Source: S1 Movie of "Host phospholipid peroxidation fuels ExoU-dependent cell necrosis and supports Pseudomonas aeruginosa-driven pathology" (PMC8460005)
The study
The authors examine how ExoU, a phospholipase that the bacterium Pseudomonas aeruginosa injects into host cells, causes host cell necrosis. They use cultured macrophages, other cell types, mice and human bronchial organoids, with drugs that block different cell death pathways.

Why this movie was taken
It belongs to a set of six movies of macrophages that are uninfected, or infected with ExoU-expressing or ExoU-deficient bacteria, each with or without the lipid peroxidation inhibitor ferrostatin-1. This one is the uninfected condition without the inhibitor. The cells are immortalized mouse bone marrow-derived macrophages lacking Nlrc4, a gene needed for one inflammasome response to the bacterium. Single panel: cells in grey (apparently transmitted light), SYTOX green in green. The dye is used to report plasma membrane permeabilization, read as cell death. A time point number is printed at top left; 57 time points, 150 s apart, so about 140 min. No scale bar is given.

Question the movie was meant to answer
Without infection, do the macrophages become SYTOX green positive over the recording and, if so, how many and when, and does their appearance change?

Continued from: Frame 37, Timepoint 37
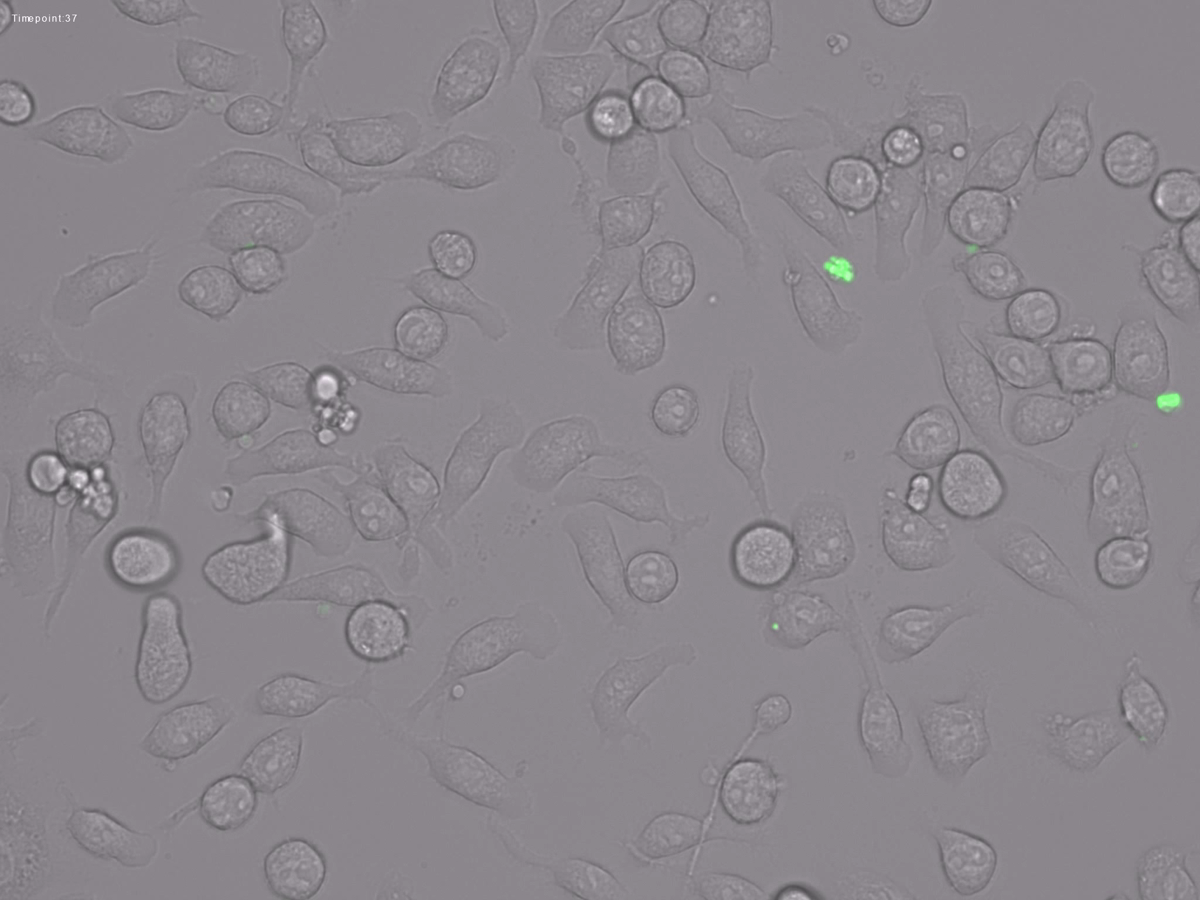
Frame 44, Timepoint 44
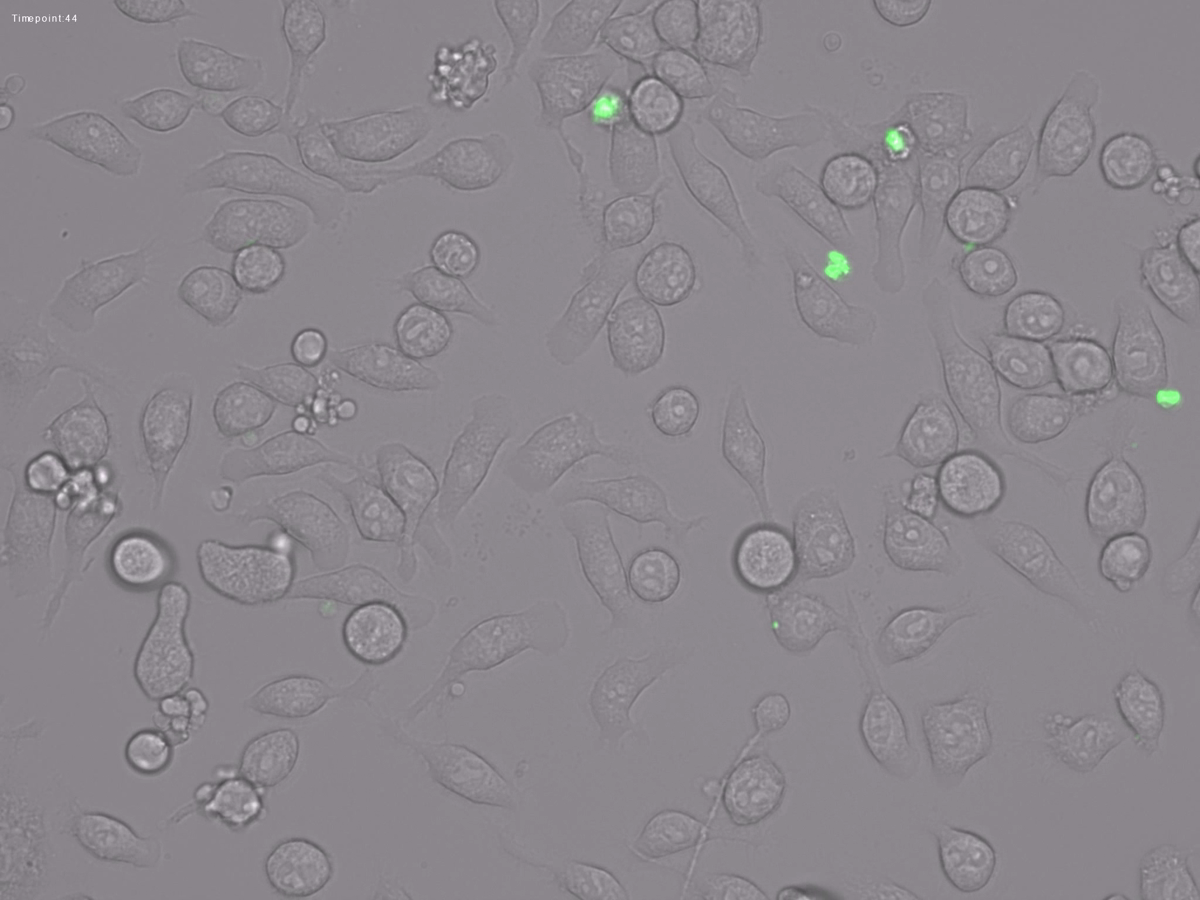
The uninfected macrophages now lose cells faster, and two compact, refractile, rounded bodies in the upper groups become permeable. The central one changes from a smooth sphere to a granular clump with a first SYTOX spot within one time point, at about 95 min, and is strongly positive 5 minutes later; the right-hand one collapses and becomes bubbly, then admits dye one time point later, at about 102.5 min. Both had been small and condensed since the start, so late failure of dying cells is likely, though primary necrosis is possible. They are the first probable whole-cell SYTOX conversions in this movie. The refractile fragment beside the macrophage right of centre also turns dull and granular over about 5 minutes but stays dye-free, so it is probably poor in nucleic acid.

More macrophages disassemble while excluding dye. A spread cell near the top becomes a cluster of blebs within 5 minutes; an oval one at lower left blebs, then separates into a sphere and vesicles; a bright cell at the far right fragments; and a nearby lower-left cell has just begun blebbing. This still fits background apoptosis, perhaps from culture or imaging stress, with permeabilization lagging. Most cells remain intact, and the earlier fragments on the left still exclude dye.

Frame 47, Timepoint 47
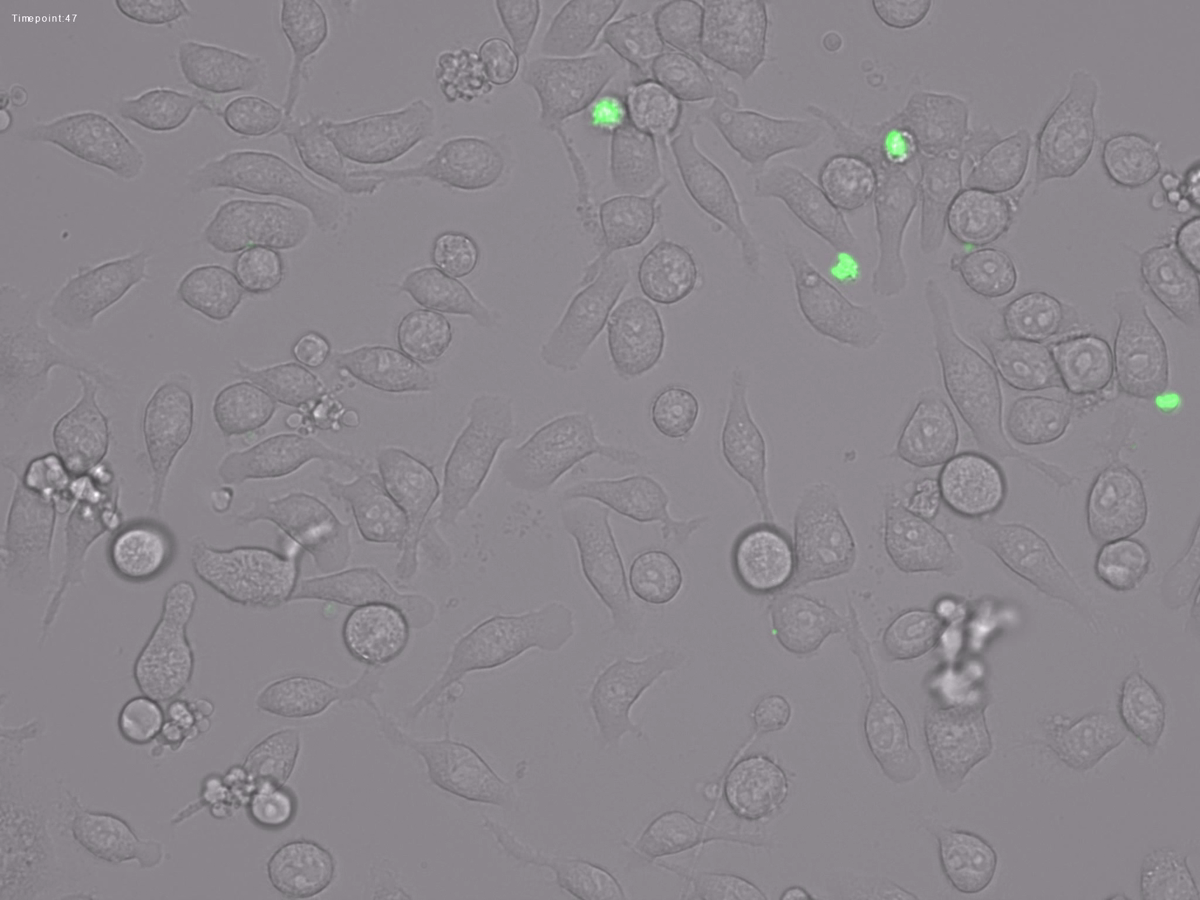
No new macrophage loses its membrane barrier in these 7.5 minutes, but cells already dying advance. The lower-left cell that had just begun blebbing contracts, then separates into a refractile sphere and vesicles within about 5 minutes, still excluding SYTOX. The blebbed cell near the top divides the same way within one time point: a smooth rounded body comes out of the cluster and stays beside it. This repeated sequence strengthens the apoptotic reading.

In the two newly permeable cells SYTOX keeps spreading rather than jumping: the stained area grows by roughly 15% in the central body and by over a third in the right-hand one, which turned positive later. This is expected if dye is still reaching nucleic acid. The older left-hand sphere stays about the same size but turns duller and granular, and its vesicles lose refractility, perhaps an early step toward secondary necrosis, but no dye enters.

A macrophage at lower right retracts its bleb and stays intact. The blurred, dye-free clump nearby drifted in above the focal plane, so it does not mark a local death.

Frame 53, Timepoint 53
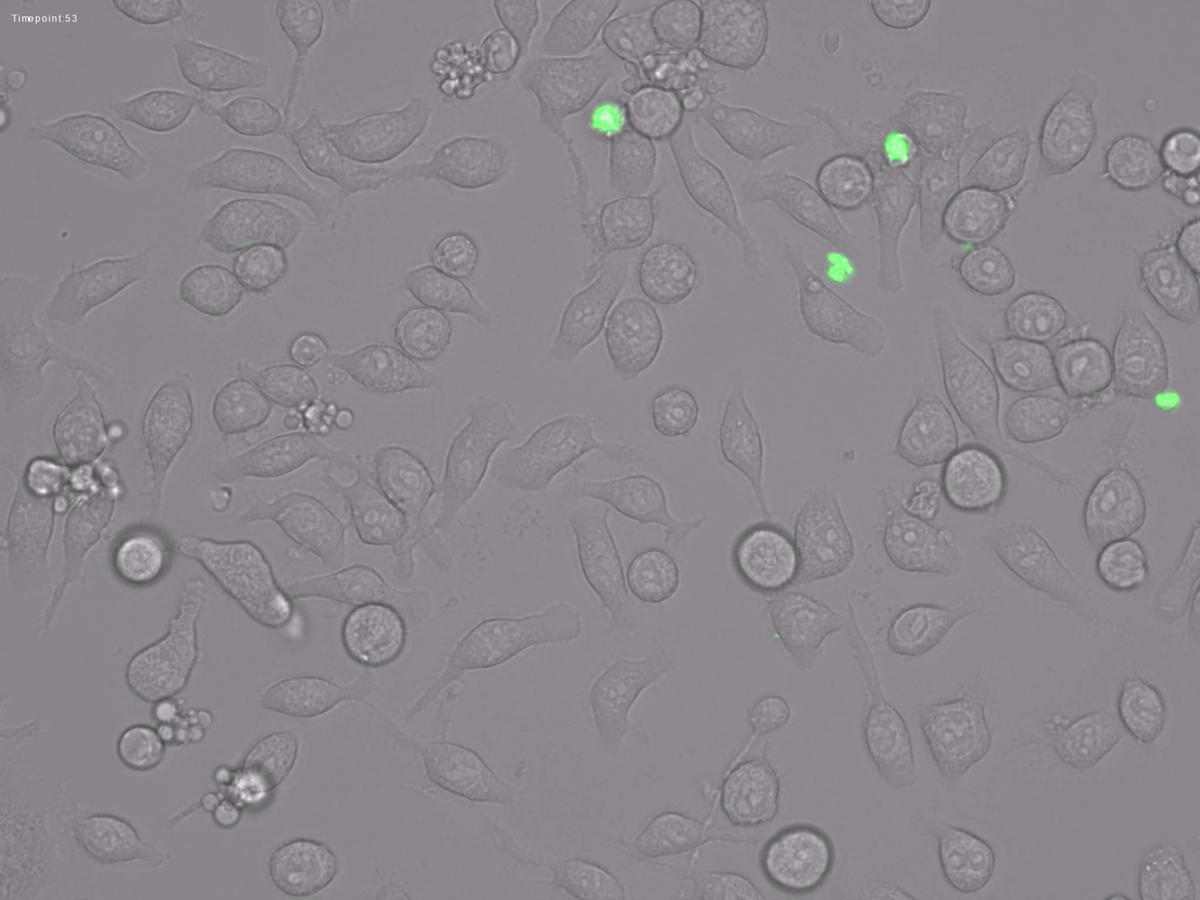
No further macrophage becomes SYTOX-positive in these 15 minutes, but disassembly without membrane failure reaches another cell. In the top group, an oval macrophage squeezed among its neighbours stays intact for most of the interval, then breaks into a cluster of small vesicles within about 5 minutes, again fitting apoptosis. The two cells already permeable stay bright.

Earlier fragments mature without admitting dye. At lower left and in the older left-hand cluster, tightly packed blebs become separate, smooth, round vesicles, probably as they detach or swell after the contractile cortex relaxes. One lower-left sphere looks granular with a bright centre, though it sits above the other fragments, so a focus shift could explain this as well as approaching secondary necrosis. A refractile sphere now sits with the fragments at the far right, though it may have drifted in.

Most living macrophages remain sealed and motile: a left-hand cell carrying a bright protrusion elongates as the protrusion swings round and shortens. A dye-free sphere with attached bubbles floats through the field early on, and a large dye-free round cell enters at the bottom without visible attachment. Neither belongs to the adherent population, so they should not be counted with it.

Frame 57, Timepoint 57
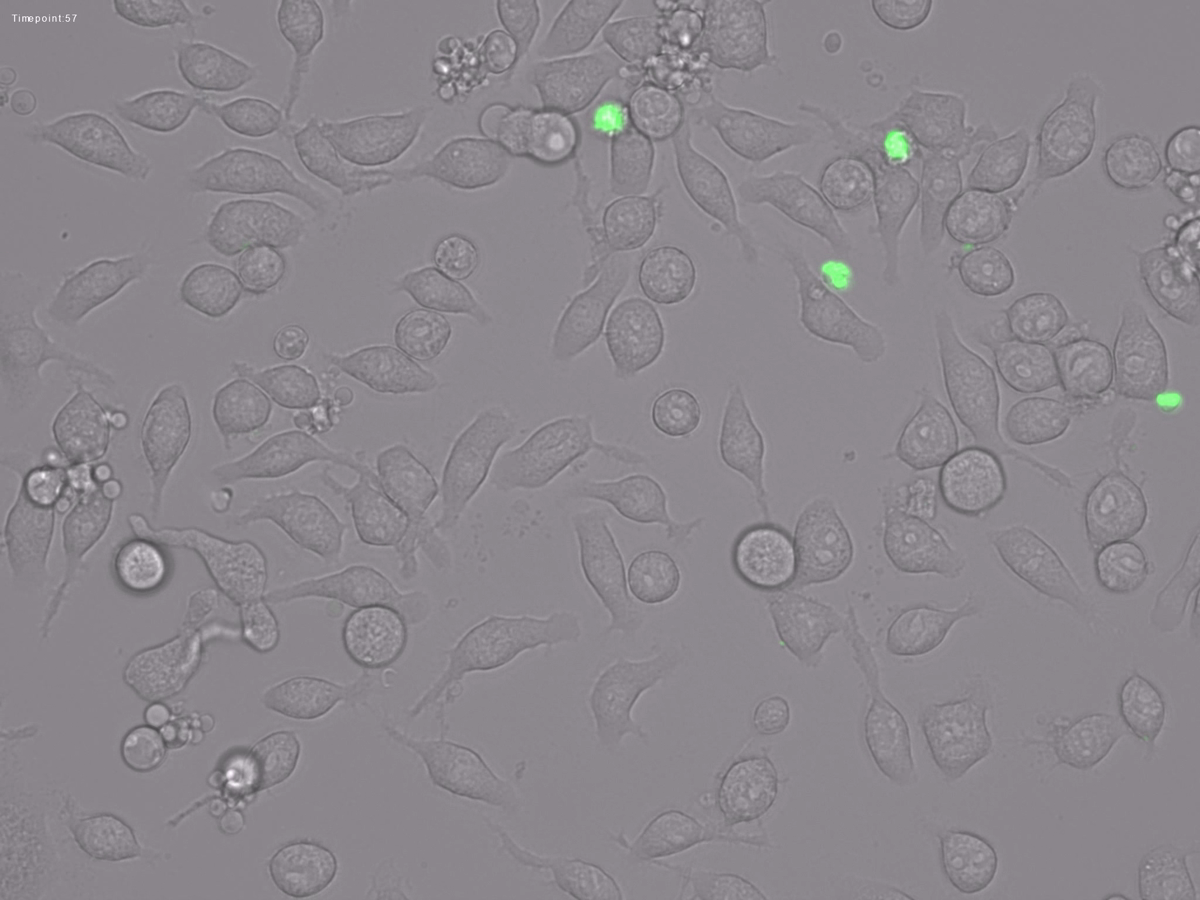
The macrophages end the recording with mostly sealed membranes, and no resident cell gains SYTOX in these last 10 minutes. A blurred SYTOX-positive body, large enough for a whole cell, shows at the left edge for a single time point, at about 132.5 min; it is probably a dead cell floating past above the layer. Disassembly continues in the layer itself: a second oval macrophage in the top group gives way within about one time point to vesicles and a refractile sphere, and a rounded cell at the far right edge becomes blebbed. Both exclude dye, again fitting apoptosis before permeabilization.

On the left, the motile macrophage's raised protrusion flattens into a bulbous, narrow-necked end, while a bright ridge swings across and meets its pear-shaped neighbour. Actin-driven probing of that contact is likely; fusion or engulfment is not shown.

The large round cell that entered at the bottom drifts off across the population, so it is unattached.

Overall, only two probable whole-cell conversions occurred in the resident population, at about 95 and 102.5 min, among well over a hundred cells. SYTOX therefore records little background permeabilization but underestimates background disassembly, and floating dead cells can pass uncounted.

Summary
Macrophages stay viable by keeping a sealed plasma membrane, while their cortical actin and adhesions reshape them. Here most cells excluded SYTOX for all 140 min, and many rounded ones flattened or elongated. Early blebbing was often reversible. At the start, dye marked mainly one remnant, probably of an earlier death.

A vesicle-bearing cluster came apart between 20 and 37.5 min. From 55 min onward, whole macrophages blebbed, contracted and split into refractile spheres and vesicles, often within 5–10 min. About eight did so by the end, mostly after 90 min, and a ninth had begun. This fits apoptosis, in which the membrane stays sealed while the cell breaks up, but no caspase was measured. Dye entry followed only sometimes: the early cluster collapsed and admitted it from about 70 min, and two bodies condensed since the start became permeable at about 95 and 102.5 min. Their smooth outlines collapsed at or one time point before dye entry. This is probably secondary necrosis, the known fate of apoptotic cells that phagocytes do not remove (PMC13631255). Most later fragments were still dye-free at 140 min.

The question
Few uninfected macrophages became SYTOX-positive. I saw two probable whole-cell conversions, first positive at Timepoints 39 and 42, among well over a hundred cells (under 2%). The remnant was positive from Timepoint 1, and the drifting cluster was faintly positive at Timepoint 29 and clearly so by 30; neither is a new whole-cell conversion. A blurred positive body, probably a floating dead cell, passed the edge at Timepoint 54 only. Small positive specks are probably debris.

Appearance did change: many cells spread, and about eight disassembled without dye entry. The movie answers clearly for permeabilization in this field, but only partly for death, because SYTOX misses cells breaking up with sealed membranes. For scale, bright SYTOX bodies rose from 1 to 4 here and from 2 to 36 in the companion field infected with ExoU-expressing bacteria. Each is one field, with drifting cells.

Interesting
1. Disassembly increased late and outnumbered permeabilization. Cells also split into spheres and vesicles in the companion uninfected field with ferrostatin-1, where bright SYTOX bodies, some of them drifting, went from 2 to 9; lipid peroxidation is therefore an unlikely sole cause. Background apoptosis may build up from light, medium or culture stress. I am confident of the pattern, moderately of apoptosis, and unsure of the cause. Annexin V, a caspase-3/7 reporter, a caspase inhibitor and fields imaged only at the end would test this.

2. Neighbouring macrophages did not visibly engulf fragments, although some stayed in contact for over an hour. Clearance could be slow, or "eat-me" signals weak or unrecognized. I am confident that fragments persisted, but less so that uptake was absent, since transmitted light can miss it. Labelled apoptotic cells carrying a pH-sensitive dye would measure uptake.

3. Many macrophages became flatter and more elongated between Timepoints 1 and 30. They may have been recovering from recent plating or handling, or responding to imaging. The shape change is fairly certain, its cause a guess. Varying the time since plating and the light dose, while measuring cell area and adhesion markers, would separate these.

